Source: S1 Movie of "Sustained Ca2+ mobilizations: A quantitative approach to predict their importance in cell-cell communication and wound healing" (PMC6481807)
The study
The authors scratch-wound confluent sheets of human corneal limbal epithelial (HCLE) cells, or add nucleotide agonists to unwounded sheets, film calcium, and test what purinergic receptors and pannexin channels do in signalling between cells and in migration.

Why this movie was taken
It is the basic description of the response to a scratch, with no inhibitor or agonist. Cells were preloaded with 5 µM Fluo-3AM, a dye that brightens when calcium rises; it is the only marker. Intensity is shown in false colour, apparently dark blue for low through green and yellow to red for high (no key in the frames). Single panel, Zeiss 880 confocal, 10x. The first frame shows the sheet before the scratch; the cell-free strip in later frames is the wound. The caption states one image every 3 s for 2 hours, but the file has about 435 distinct images, so the time covered and the interval are unsure. No printed clock. Scale bar 60 µm.

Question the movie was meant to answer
Does calcium in the cells change after a scratch wound, and if so when, where and for how long?

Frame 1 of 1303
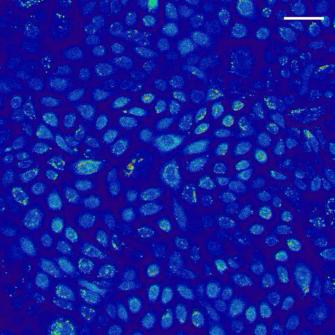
The corneal epithelial sheet is at rest and unwounded: cells occupy the whole field with no cell-free strip, and nearly all show low Fluo-3 signal. In epithelia generally, pumps hold cytosolic calcium near 100 nM by exporting it or loading it into the endoplasmic reticulum, leaving a steep gradient that a stimulus can release within seconds. Torn cells spill ATP, which acts on neighbours' P2Y receptors (store release through IP3) and P2X channels (entry from outside). Pannexin channels can release more ATP, and gap junctions can pass messengers directly. The scratch will test whether such a signal arises here, how far it travels and how long it lasts.

The brighter ovals, roughly 20–30 µm long, are probably nuclei with the thick cytoplasm around them; the dim spaces between are probably thin cell margins, since the sheet is confluent. Bright puncta in some cells suggest dye trapped in organelles rather than cytosolic calcium. Scattered cells have moderately higher signal, with no organised front. They may have higher resting calcium or be firing spontaneously, but Fluo-3 is not ratiometric, so uneven loading or cell thickness could do the same. One frame cannot separate these; it serves as each cell's baseline.

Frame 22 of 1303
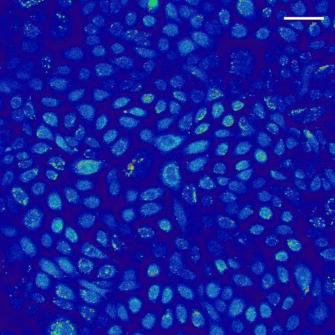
The unwounded sheet stays at rest: no cell fires a clear calcium transient, and no wave crosses it. The same scattered cells keep their moderately higher Fluo-3 signal throughout, while their neighbours stay low. A few dim cells, such as an elongated one near the upper right edge, look slightly clearer, but the change is too small to tell from noise or a slight focus shift.

This steadiness makes spontaneous firing a weaker explanation for the brighter cells, because store-release spikes in epithelia usually rise and decay within tens of seconds. Steady differences in dye loading, cell thickness or resting calcium fit better. The interval probably covers only about a minute (21 frames at 3 s), though, so slow or rare spiking is not excluded. The bright puncta also persist in place, consistent with dye trapped in organelles. Calcium pumping and leak are probably in balance, giving a quiet baseline against which to judge the scratch.

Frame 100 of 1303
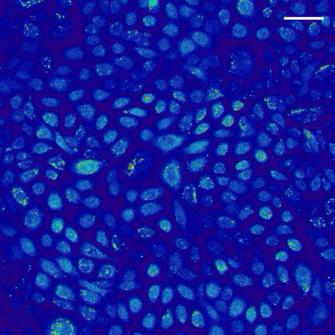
The sheet remains intact and at rest: no cell fires a distinct calcium transient, no wave passes between neighbours, and no cell-free strip has opened. The cells with higher Fluo-3 signal are the same ones as before, and the small differences between frames are no larger than flicker. An elongated cell in the upper centre looks slightly clearer, but it gives no convincing rise and fall.

The interval spans 78 frames, about 4 min at 3 s each, or about 7 min if the file really covers the two hours of the caption. A longer quiet stretch further weakens spontaneous spiking as the cause of the brighter cells and favours steady differences in loading, thickness or resting calcium. It also suggests that any ATP the unwounded cells release is too little, or broken down too fast, to trigger visible signalling, and that imaging itself is not provoking a response. Spikes shorter than about 9 s could still be missed between the images examined.

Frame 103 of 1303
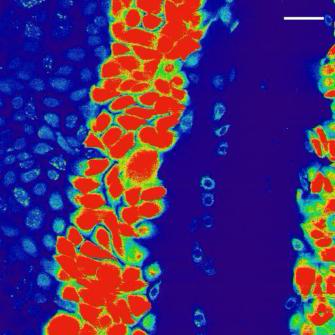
The scratch has torn out a strip roughly 200–260 µm wide, and the surviving cells on both sides now carry very high cytosolic calcium. Beside the left edge, Fluo-3 reaches the top of the scale through a band about 130 µm (several cells) deep, while cells just beyond stay at their earlier low level. Distance from the injury therefore predicts the response better than resting brightness: even the large, dim cell with bright puncta is saturated.

The rise falls within about 9 s, between two images three frames apart, so its onset and spread are unresolved, and the sharp outer border may be a front caught in transit or its limit. A band following the wound fits ATP diffusing from torn cells and opening stores through P2Y receptors, probably with some entry through P2X; gap-junction relay remains possible. Dim, ring-like remnants in the strip and faint cells at its edge have probably ruptured and lost dye. Saturation hides differences in amplitude.

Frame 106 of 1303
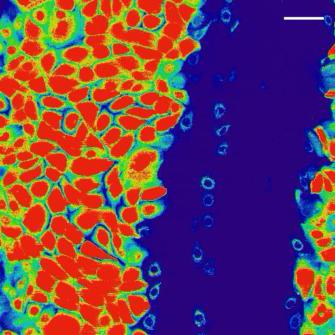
The calcium signal has swept outward from the wound as a wave, so the sharp border noted earlier was a front in transit, not its limit. Cells 75–175 µm beyond that border, at baseline about 9 s ago, now have high or saturated Fluo-3 to the far left of the field, including those that had been dim and punctate. Patchy, intermediate cells in the upper and lower left corners probably mark the leading front or weaker responders.

The front therefore moved at roughly 10–20 µm/s or faster, because it may have left the field before this image. Over some 250–300 µm this is fast for free diffusion of ATP from torn cells alone, so relayed ATP release, gap-junction spread, or fluid stirred by the scratch may have helped. In wounded corneal endothelium the wave crosses a cell-free gap, so an extracellular signal can carry it there (PMC6409003).

Cells behind the front mostly stay saturated, so recovery has not begun broadly. Several cells right at the margin have instead collapsed to dim rings, probably because torn membranes are leaking dye.

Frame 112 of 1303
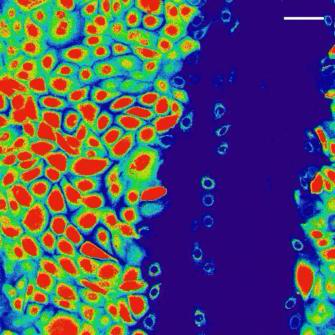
The cells have started to clear the calcium that the wave released. On both sides of the wound, Fluo-3 falls from saturation in the thin cell margins first, leaving saturated centres. Those centres are probably nuclei and thick cytoplasm, where more dye, or slower nuclear clearance, keeps the signal clipped. The fall begins within about 18 s (six frames), as expected if SERCA and plasma-membrane pumps now outpace declining store release.

Recovery is uneven: upper cells dim most, while a cluster at mid-height far from the wound stays saturated, perhaps because the wave reached it later. An elongated cell at the wound edge also stays saturated, possibly through continued entry.

Several margin cells have instead faded to rings or an even, dim signal, more like dye leakage than recovery. Most of the intermediate corner cells had reached their highest signal by the last image and rise little further, so they were probably weaker or thinner responders rather than the leading front.

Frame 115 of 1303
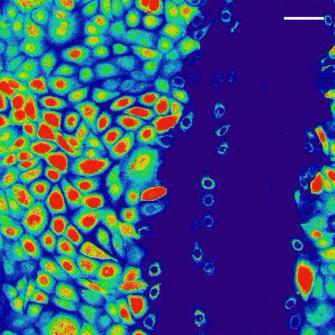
Most surviving cells continue to clear calcium, and the fall now reaches their centres, probably nuclei and thick cytoplasm. In the upper sheet nearly all the saturated centres have dropped to intermediate Fluo-3 within about 9 s. Below mid-height, the saturated cores shrink inward. No cell visibly rises again and no second wave follows, so pumping into stores and out of the cell is probably outpacing release.

Neighbours recover at different rates: a teardrop-shaped cell falls out of saturation almost throughout while adjacent cells stay clipped. This suggests each cell largely sets its own decay, though unequal dye loading could mimic it. The slow group extends from far in the sheet to the wound edge, weakening my earlier idea that it stayed high because the wave arrived late.

The elongated edge cell and a large cell on the opposite margin remain saturated, consistent with continued entry through damaged membrane. The cell just below the former fades toward a ring, more likely dye loss than recovery.

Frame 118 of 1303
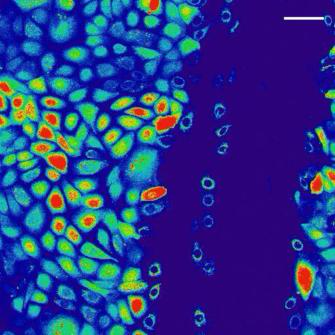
The sheet is clearing calcium quickly and most cells are now well below saturation, after only about 9 s more. Fluo-3 falls to low or intermediate levels in the upper sheet and in the lower, wound-distant cells. No cell visibly rises again, so pumping still outpaces release.

Cells differ in when they recover. A broad, almost fully saturated cell at mid-height drops below neighbours whose saturated cores were smaller, while the large cell beside it stays clipped. Unequal dye loading alone would preserve their order, so this supports cell-specific decay, probably reflecting differences in receptors, stores or pumping.

The elongated edge cell turns mottled just below saturation and the large opposite-margin cell's core shrinks slightly, so any continued entry there is probably being overcome. Several recovered cells show dim centres with brighter rims or puncta, consistent with organelle-trapped dye reappearing as cytosolic signal falls.

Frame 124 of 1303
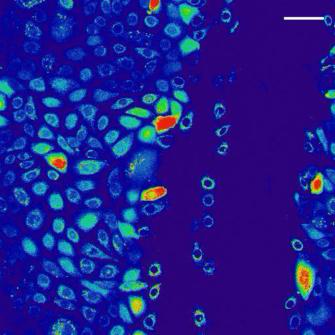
The sheet is returning toward rest, but cells bordering the wound recover more slowly. Over about 18 s (six frames), most cells farther back drop to low Fluo-3, so a typical transient here has lasted about a minute after the scratch.

At the edge, two upper cells hold an almost steady intermediate signal while their inner neighbours fade. Being unclipped, this looks like a real plateau, probably calcium entry balancing the pumps through P2X, store-operated channels or damaged membrane. A polygonal edge cell stays saturated, whereas the elongated one and the large opposite-margin cell decline slowly. Edge position is not the whole cause: one large cell deep in the sheet also remains partly saturated.

Many intact, recovered cells now show rings around dim, probably nuclear, centres, with dye likely held in perinuclear organelles. A ring alone therefore does not prove rupture, as I implied earlier; the margin cells' abrupt early collapse remains the better evidence.

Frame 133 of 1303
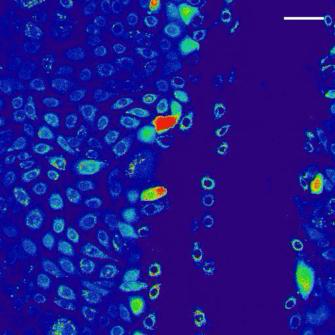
The transient is ending in most of the sheet, while sustained calcium is becoming mainly a property of the wound edge. Over about 27 s (nine frames), cells behind the margin settle to low Fluo-3. Most of the fall comes early and little changes at the end, as expected when pumps near balance with leak. The large deep cell that stayed partly saturated drops within about 18 s to a dim interior with bright puncta, so its recovery was delayed rather than blocked.

Edge cells follow different courses. The two upper ones keep their plateau and the polygonal one stays saturated, whereas the large opposite-margin cell falls steadily. The elongated cell clears from its inner end while its wound-facing end stays clipped, which suggests local entry through damaged membrane, though unequal thickness could contribute.

One broad cell deeper in the sheet keeps an intermediate signal and barely changes. It is close to its own pre-scratch level, so this is probably its usual dye loading or resting calcium rather than renewed release.

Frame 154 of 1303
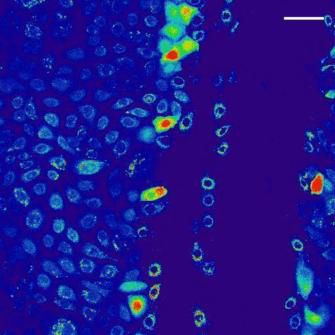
Cells at the wound edge are raising calcium again while the sheet behind them stays near rest, so a second, local phase has begun. In the upper margin, the two plateau cells climb and their previously recovered neighbours follow. One inner neighbour goes from low Fluo-3 to saturated at its centre within about 30 s, and adjoining cells then brighten. A fresh rise in recovered cells cannot be slow clearance alone.

The spread covers only about 20 µm per 9 s, or some 2 µm/s, far slower than the first wave, and stays within a small cluster. This suggests short-range signalling, probably gap-junction messengers or local ATP release, perhaps through pannexin channels; calcium entry could amplify it.

Edge cells are not synchronised. A lower cell and two on the opposite margin also rise, while the polygonal cell falls to a saturated core, the large opposite cell keeps falling, and the elongated one dips slightly and recovers. The broad deep cell stays level.

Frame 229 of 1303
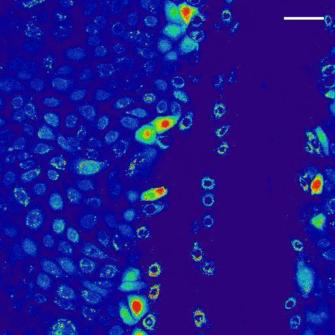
Cells along both wound edges are now signalling in repeated, unsynchronised pulses rather than through one sustained rise. Over 75 frames, nearly 4 min, the lower edge cell falls out of saturation, then rises again, while a small cell just above it fires two short pulses about 2 min apart. The polygonal mid-edge cell falls, levels off and rises again, recruiting the rounded cell beside it. Such cycles fit repeated store release and SERCA refilling.

On the opposite margin, one resting cell brightens, then adjoining cells follow; those soon recover while the first stays raised. The upper cluster's peak shifts between cells as others dim. These local handovers suggest gap-junction messengers or short-range ATP, though independent firing is possible.

Signalling is not confined to the edge: two neighbouring cells about 110–140 µm back brighten in turn, and another about 265 µm back flares briefly, without starting a wider wave. The elongated edge cell also fires a short pulse that fills its inner end, then drops within 9 s to its raised level. The large opposite cell shows only a small bump as it declines, so a raised level and pulsing can coexist in one cell.

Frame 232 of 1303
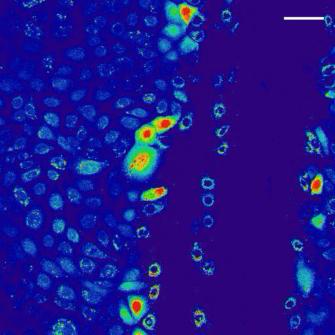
A third cell has joined the chain along the wound edge. The rounded cell, already recruited by its mid-edge neighbour, climbs into saturation at its centre. The large, punctate cell touching it goes from near-baseline Fluo-3 to close to the top of the scale within about 9 s, first at the end next to the rounded cell. So fast a rise across a cell roughly 50–60 µm long fits regenerative release from IP3-sensitive stores. It also shows that a cell which fired in the first wave and recovered can fire again.

The order, cell to touching cell, strengthens the case for local signalling over independent firing, probably by gap-junction messengers or short-range ATP. Cells just inland stay low, so either the signal is short-ranged or they are less responsive.

Elsewhere, one cell of the lower edge cluster and a slender cell on the opposite margin clear calcium, while the elongated edge cell holds its plateau. Pulses therefore begin and end independently around the wound.

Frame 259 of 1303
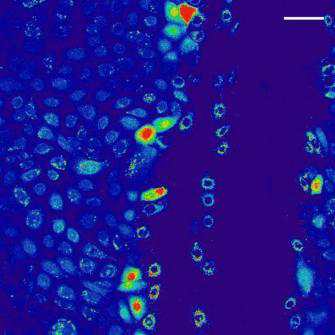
The large punctate cell ends its pulse abruptly while its touching neighbour stays saturated, so recovery is controlled largely cell by cell. After the peak, Fluo-3 creeps up at the cell's far end, holds nearly level for about 55 s (18 frames), then falls near baseline within about 27 s. Its puncta persist as they did after the first wave, so this looks like recovery rather than rupture. Calcium inhibition of IP3 receptors, store depletion or closing entry channels could let the pumps win suddenly.

The chain recruits no further cell. Its mid-edge initiator peaks, then is the first to fall, dropping to a raised level before the punctate cell gives way, while the rounded cell between them stays high longest. Recovery therefore does not simply follow firing order.

In the lower edge cluster, an upper cell climbs to a saturated centre and its slender neighbour rises with it, while a cell farther down begins to decline. At the top, the edge cell saturates throughout and its neighbour peaks, then partly recovers. The elongated cell keeps its plateau and the inland sheet stays quiet, so signalling remains local.

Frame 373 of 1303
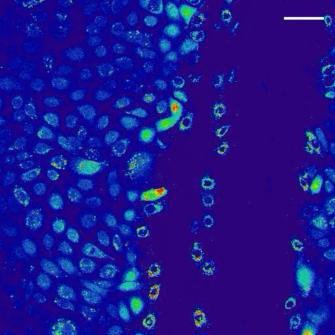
Edge cells are ending their pulses without returning fully to rest, settling at raised calcium, and the sheet enters its quietest spell since the scratch. Over 114 frames, nearly 6 min, the top edge cell, the rounded mid-edge cell and the lower cluster lose their saturated Fluo-3 centres mostly in the first half, then hold nearly level at intermediate signal. A fall to an unclipped plateau suggests that store release has stopped while calcium entry, probably store-operated or P2X, still balances the pumps.

Late on, a slender edge cell touching the mid-edge initiator, which had pulsed once before, rises from low signal to a near-saturated centre. The initiator was already raised but did not visibly peak first, so this may be a relay or independent firing. On the opposite margin, one cell pulses briefly and another, at the bottom of the field, rises gradually and holds high for more than a minute.

The elongated cell's plateau drifts only slightly lower, its wound-facing end still clipped. The inland sheet fires no clear transient, and the wound has not visibly narrowed.

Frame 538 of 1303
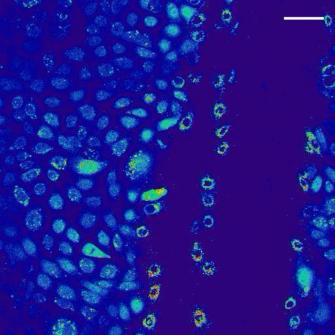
Raised calcium is ebbing along the wound edge while a new pattern of brief, repeated pulses begins. Over 165 frames, about 8 min, the top edge cell, the mid-edge initiator and the lower cluster drift toward lower Fluo-3, probably as entry wanes. The elongated cell's wound-facing end is also falling.

The slender edge cell recovers, then fires several weaker pulses, fitting store release and refilling; its initiator shows no matching peaks, which favours independent firing over relay. The large opposite-margin cell pulses three times, a little over a minute apart, from its raised level, and smaller cells on that margin fire about every one to two minutes. A slender cell in the lower edge cluster fires once, strongly. Most pulses last well under a minute, unlike the minutes-long elevations before.

Inland, a cell about 200 µm from the wound brightens and decays without recruiting neighbours, perhaps spontaneously, and one about 60–75 µm from the upper margin flares for under 20 s. A teardrop-shaped cell nearer the edge instead rises gradually and stays raised, more like slow entry than store release. The wound still has not visibly narrowed.

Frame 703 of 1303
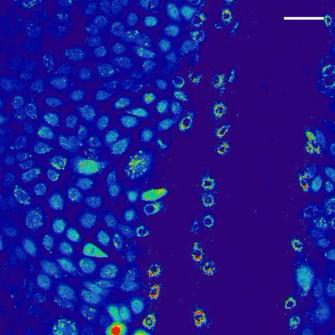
Single cells along both margins now fire short, repeated calcium spikes, about three per minute in the field compared with two before. Over 165 frames, about 8 min, a cell at the bottom of the field spikes three times, 1.5 to 4 min apart, each time saturating and clearing within about 20 s. Such cycles fit IP3-driven store release and SERCA refilling. A neighbouring cell fires alone first, then follows that cell within about 9 s on its next spike, stays quiet on another, and joins it again at the end. Short-range relay by gap-junction messengers or local ATP is therefore possible but not obligatory.

The large opposite-margin cell pulses twice, about 80 s apart and no more strongly than before, and drops each time below its earlier level, regaining it only slightly. The undershoot probably reflects pumps still activated by the pulse, or SERCA refilling emptied stores.

The mid-edge initiator fires a brief pulse, and one upper edge cell fires several small ones while its neighbours keep fading. An upper cell several diameters inland fires again without recruiting neighbours. The elongated cell's raised signal falls a little and then levels; the teardrop-shaped cell stays high. The wound shows no clear narrowing.

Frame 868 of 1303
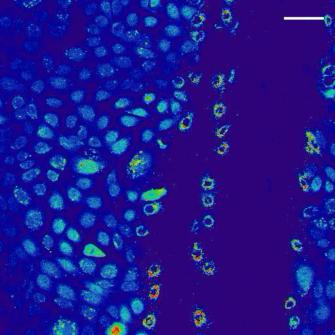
Calcium spiking is spreading inland: cells more than 60 µm from the wound now give about half of the spikes, and the rate has risen to more than four per minute. Over 165 frames, about 8 min, upper cells roughly 75, 130, 160 and 170 µm from the margin begin firing one after another, and others fire as far as 250–300 µm back. This drift is far too slow to be a wave; perhaps cells become excitable at different times, or low-level ATP accumulates.

The bottom-edge cell is a repeat pulser, spiking five times, about 1.5 to 3.5 min apart. Each spike clears within about 20 s, so most of its time is spent at low Fluo-3. This fits IP3-driven release, SERCA refilling and another release. Its neighbour sometimes fires within 20 s of it and sometimes alone, so relay is not obligatory.

The mid-edge cell also fires, twice and strongly, and the large opposite-margin cell fires its strongest late pulse early on, then stays quiet. The elongated and teardrop-shaped cells hold nearly steady, so entry and removal remain close to balance there. The wound has not visibly narrowed.

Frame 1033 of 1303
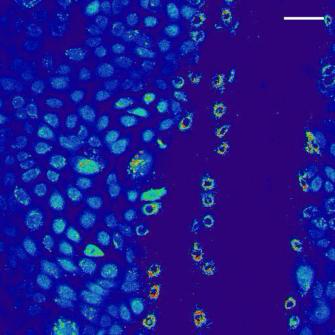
Cells keep firing brief calcium spikes, about four per minute, half of them inland, so late signalling looks like irregular cycling of calcium stores with some local coupling. Over 165 frames, about 8 min, the bottom-edge repeat pulser fires a weak spike, then a strong one after a longer gap. It repeats, but not at fixed intervals.

In the upper-middle margin, the slender edge cell and the cell just inland of it saturate together, within the same 9 s. The slender cell then fires twice more, and the adjacent mid-edge cell follows about 80 s and 60 s later. The joint spike suggests rapid sharing, by gap-junction messengers or local ATP; the later lags are long enough for slow relay or independent cycles.

Inland, a cell about 140 µm back fires just before two neighbours some 165 µm back, which peak together within 9 s; later it again precedes one of them. Such repeated order favours local relay, and shows it is not restricted to the edge. One of these cells then spikes repeatedly. The elongated cell's wound-facing end falls further, suggesting waning entry or recovering membrane, while the teardrop-shaped cell stays level. The wound shows no clear narrowing.

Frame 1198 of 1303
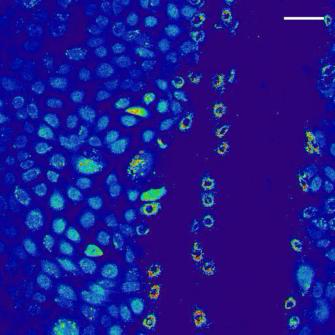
Calcium firing continues at about the same pace, roughly four spikes per minute, while most of the sheet stays level. Over 165 frames, about 8 min, the bottom-edge repeat pulser spikes strongly four times, one to three minutes apart, each clearing within about 20 s, and a spindle-shaped group inland of it fires twice. Such cycles fit repeated IP3-driven release and refilling.

Along the upper-middle margin the slender edge cell fires twice, and the adjacent mid-edge cell follows each time, after roughly 55 s and then 45 s. Two consistent pairings, with shorter lags than before, make a link between the two more likely, perhaps through local ATP or gap junctions, though similar independent cycles could drift into step. Near the end, another slender cell about 70 µm from the wound climbs alone from its steady signal for a single image.

The deep inland cell that had peaked earlier stays quiet, but its neighbour about 170 µm back spikes at least six times. The elongated cell's wound-facing end no longer falls, so its entry and pumping are probably near balance rather than entry steadily waning. The teardrop-shaped cell stays level, and the wound has not narrowed.

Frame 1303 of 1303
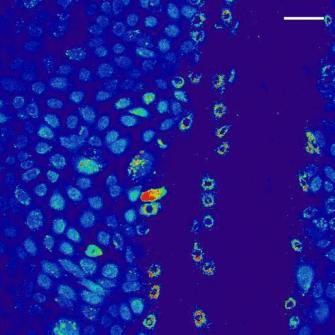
The sheet ends the movie still signalling: most cells hold low Fluo-3, while scattered cells, mostly inland, spike about four times per minute. Over 105 frames, about 5 min, the elongated edge cell breaks its long plateau. Its inner end climbs gradually for nearly 4 min into saturation, while its wound-facing end rises only slightly. A rise from the inner end weakens my idea that leakage at the wound-facing end drives it. Renewed store release, entry or failing pumps are all possible. A small cell touching that end brightens slightly last, perhaps by local relay.

Two adjoining spindle-shaped cells in the lower sheet, roughly 90 µm inland, fire together and do so again about 70 s later, though the first had also fired alone; this points to local coupling without a spreading wave. The slender edge cell again leads the mid-edge cell, now by less than 20 s. The bottom-edge pulser fires twice more, the second time just after its neighbour, reversing their earlier order. A cell about 150 µm inland fires strongly once.

The teardrop-shaped cell stays high. The wound remains open, so calcium signalling outlasts the initial wave without visible closure here.

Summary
Confluent corneal epithelial cells keep cytosolic calcium low and steady, and the sheet stayed quiet for about 100 frames, or 5 min at 3 s per frame. The scratch, between frames 100 and 103, sent a calcium wave outward at roughly 10–20 µm/s or faster through nearly the whole visible sheet within 9–18 s. ATP from torn cells acting on P2Y and P2X receptors, with some relay between cells, probably drove it. Most cells then pumped calcium back down by frames 124–133, about 60–90 s after the scratch.

Wound-edge cells recovered more slowly or held plateaus. By frame 154 (about 2.5 min) they had begun a second, local phase of unsynchronised elevations lasting up to minutes, sometimes passing between touching cells. After a lull (frames 259–373), a third pattern built up: brief spikes, mostly under half a minute, repeated by the same cells every one to several minutes. They began mainly along both margins, reached well inland after about frame 700, and continued at roughly four per minute to frame 1303, about an hour after the scratch. Repeated store release and refilling probably produced them, with calcium entry sustaining plateaus. The wound did not visibly narrow.

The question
Yes: the movie clearly shows that calcium changes after the scratch, and where. Fluo-3 rises within about 9 s near the wound (frame 103), sweeps through most of the sheet (106), and falls over frames 112–133. Renewed, edge-centred signalling is under way by 154, subsides, and is replaced by repeated spiking that spreads inland and has not faded by 1303.

Duration is answered as a minimum. The 3 s interval is the best reading, because the companion agonist recordings hold 900 frames for 45 min and also change near frame 100; it makes this movie about 65 min long. If the caption's two hours were right, all times would be nearly twice as long. Signalling outlasts the movie either way. Onset is unresolved, saturation hides peak size, very short spikes could be missed, and Fluo-3 cannot give absolute calcium. Without inhibitors, the movie cannot identify receptors or channels, nor link signalling to migration.

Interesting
1. Several ring-like remnants at the wound edge and in the wound gain bright puncta after the scratch, some within minutes and one until the end, while others stay dim. Dye in surviving organelles may be meeting millimolar external calcium. I am confident of the brightening, less so of its cause. Test with membrane-impermeant DNA dye, organelle markers and calcium-free medium.

2. A teardrop-shaped cell rises between about frames 300 and 600 and stays raised, then shortens from about 45 to 27 µm by 1303 as its pointed end disappears. Sustained calcium may activate myosin and retract it, or the cell may be reshaping independently. The shape change is clear; the link is speculative, from one cell. Test with a membrane marker, a myosin inhibitor and store-operated entry blockers.

3. Some cells spike repeatedly while neighbours stay silent, and resting brightness does not predict which. One slender edge cell leads the adjacent mid-edge cell in five successive pairings after frame 900, with the lag shrinking from about 80 to under 20 s. Differences in receptors or stores could set who fires, and weak coupling could draw two cells into step. The heterogeneity and the order are clear, their source is not. Test with a ratiometric indicator, apyrase or gap-junction block, then receptor staining of the same cells.

